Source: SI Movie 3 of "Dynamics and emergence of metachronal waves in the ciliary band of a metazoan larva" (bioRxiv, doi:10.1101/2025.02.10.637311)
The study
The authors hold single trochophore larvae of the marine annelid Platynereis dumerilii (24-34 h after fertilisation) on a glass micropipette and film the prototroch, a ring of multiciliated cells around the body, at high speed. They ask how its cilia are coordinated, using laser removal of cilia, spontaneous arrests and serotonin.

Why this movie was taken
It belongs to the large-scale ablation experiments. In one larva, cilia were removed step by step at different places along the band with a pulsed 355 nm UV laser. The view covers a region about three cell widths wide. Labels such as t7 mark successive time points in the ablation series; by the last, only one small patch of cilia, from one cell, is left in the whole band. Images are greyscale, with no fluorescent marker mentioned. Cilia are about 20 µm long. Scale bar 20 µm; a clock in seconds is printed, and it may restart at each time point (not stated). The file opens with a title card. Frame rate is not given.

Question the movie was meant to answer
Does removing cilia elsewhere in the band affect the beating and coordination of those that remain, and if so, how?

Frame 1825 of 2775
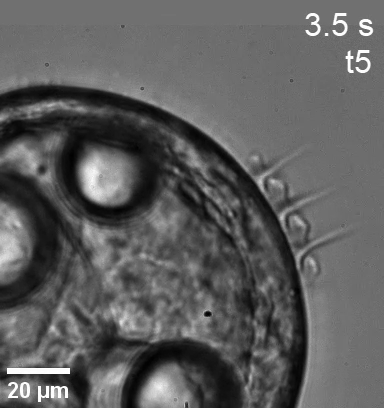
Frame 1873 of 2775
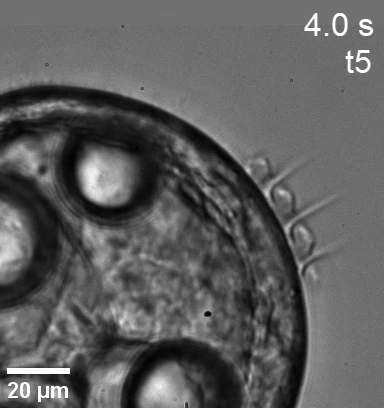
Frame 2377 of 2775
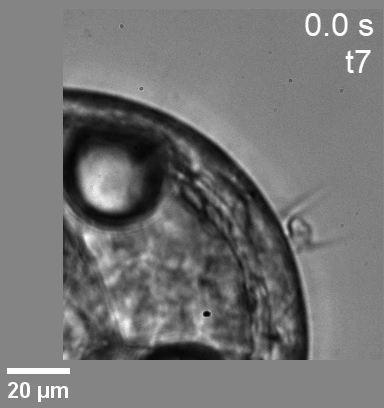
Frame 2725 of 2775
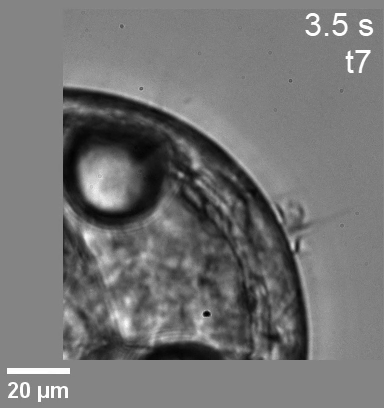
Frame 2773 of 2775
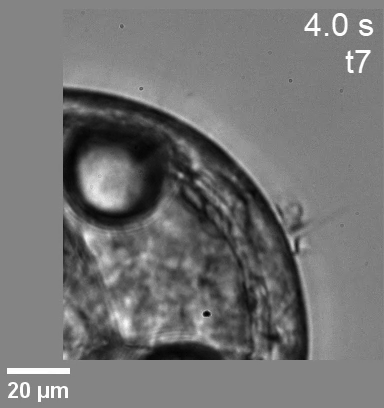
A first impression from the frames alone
About one wavelength of cilia on a partly stripped cell still shows ordered phases. The patch shrinks from about 42 to 26 to 16 µm, yet it still alternates one recovery loop with straight groups, or two loops with straight cilia between them. Repeats stay about 10-13 µm apart. A group this small need not have shown a wave: it could have beaten in unison or lost order. The background says one small patch is the last in the whole band, so if t7 is that stage no distant cilia can be supplying phase. Inference: the lag arises among cilia a few micrometres apart, through water, contact or cortex. The slightly short spacing could be an end effect or just the difficulty of measuring barely one wave.

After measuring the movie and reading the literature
Last small ciliary patch still carries a wave
In one larva, a patch of cilia about 16 µm wide, the last one left in the swimming band according to the authors, still beat as an ordered wave rather than in unison, which is what the authors themselves report and plot.

The first reader saw that the last ciliary patch on a partly stripped Platynereis cell still alternates loops with straight cilia, as though a wave survived in about one wavelength of tissue. The pixels confirm this for the one patch, in one larva, that the movie contains. The patch measures 39 µm at t5, 24.5 µm at t6 and 16 µm at t7. At t7 a wave describes the cilia better than unison in 80 of 80 decoded frames, and phase advances by about one cycle across the patch. The proposed refutation, one phase blurred by focus, fails: a synthetic unison patch is recognised as such, and the real one is not. A stricter null, with local smoothness kept and order between blocks destroyed, never matched the data in 200 trials, although its best came close.

Some limits bear on this. My frames come at 20 per second, near twice the beat frequency, so direction of travel comes from the paper's kymographs. At t6 the fits vary with time and place. No other movie films a single remaining patch. In S2 one fragment beside an ablated gap keeps its order, and in S1 the phase slope has one sign in 20 of 21 windows, though the fit is poor in six. S4 shows only the intact band through an arrest.

The interpretation, that the lag arises locally through water, contact or cortex, is supported; which of these acts is untested. The movie shows a quarter of the band, so absence of other cilia rests on the caption, and ablated cells can keep stubs. Against a cell-wide internal signal, the authors report that cilia on one cell lose locking across small cut gaps. They favour contact, with flow contributing.

All of this is in the source. The text says that the band was ablated until about one wavelength remained and the wave was almost unchanged. Figure 4 plots it through t7, and the discussion calls it the most striking evidence for local coordination.

I first thought the slightly shorter wave in the cut patch might be a residue worth keeping. It is not well supported: on the same cell at t4, before it was cut, windows of the same size towards one end already give wavelengths as short as at t7. The paper also shows wavelength differing widely between intact cells. The observation is real, correctly read and already published.

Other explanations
1. One phase, with loops from focus change: excluded for this patch; unison explains over 0.3 in 0 of 80 frames, while a synthetic unison patch is recognised. Under 0.01.
2. Locally smooth cilia without order between groups: 0 of 200 block-shifted nulls reach the observed fit, though the best comes close (0.585 against 0.593); the phase also rises steadily. About 0.02.
3. Distant cilia, residual stubs or global flow supply the phase: about 0.04. Ablated skin in view has about 5% of the patch's fluctuation; the rest of the band is not visible and stubs can persist.
4. An internal cell-wide signal: about 0.05. S3 cannot exclude it because the cell body is intact; the authors' gap experiments argue against it. A frequency gradient along the cell, which they propose, could choose direction but would still need local coupling.
5. The 'slightly short' spacing is ordinary variation: favoured. At t4, before the patch was cut at all, same-size windows at the upper end of the cell already give 8.4-8.6 deg, equal to t7.

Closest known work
Nearest: the source preprint 10.1101/2025.02.10.637311 (opened): same movie, same finding, same conclusion. Nothing is left as new.
PMC10556628, Hickey 2023 (opened, passages): model in which near-field flow gives robust waves in finite groups with open edges; simulation, not a cut cell.
PMC7017328, Stentor 2019 (opened, passages): local transient waves before global coordination; regeneration, not ablation to a remnant.
PMC9940908, zebrafish nose 2023 (opened, passages): local synchronisation and wave patches; no cilia removal seen in the passages read.
PMC5531833, Platynereis 2017 (opened, passages on metachrony): same larva, neural arrests and metachronal beating; neuron rather than cilia ablation.
PMC4528573, Volvox 2015 (abstract only): waves attributed to hydrodynamics.

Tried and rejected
Frequency and direction from S3: aliased at 20 frames/s; apparent slope flips sign between stages. One-second phase fits: unstable at t2, t5, t6. First circle fits for S1 and S2 failed; refitted, with S2 still off (median misfit about 4 px), so no S2 wavelength is claimed. My earlier statement that same-size windows on the intact cell do not reproduce the shortening held only for one position; sliding the window contradicts it and it is withdrawn. A first version of that test returned no output and was rerun lighter. Not possible here: patches smaller than 16 µm, raised viscosity, a view of the whole band at t7. Literature searches found no earlier cut-to-one-patch experiment.

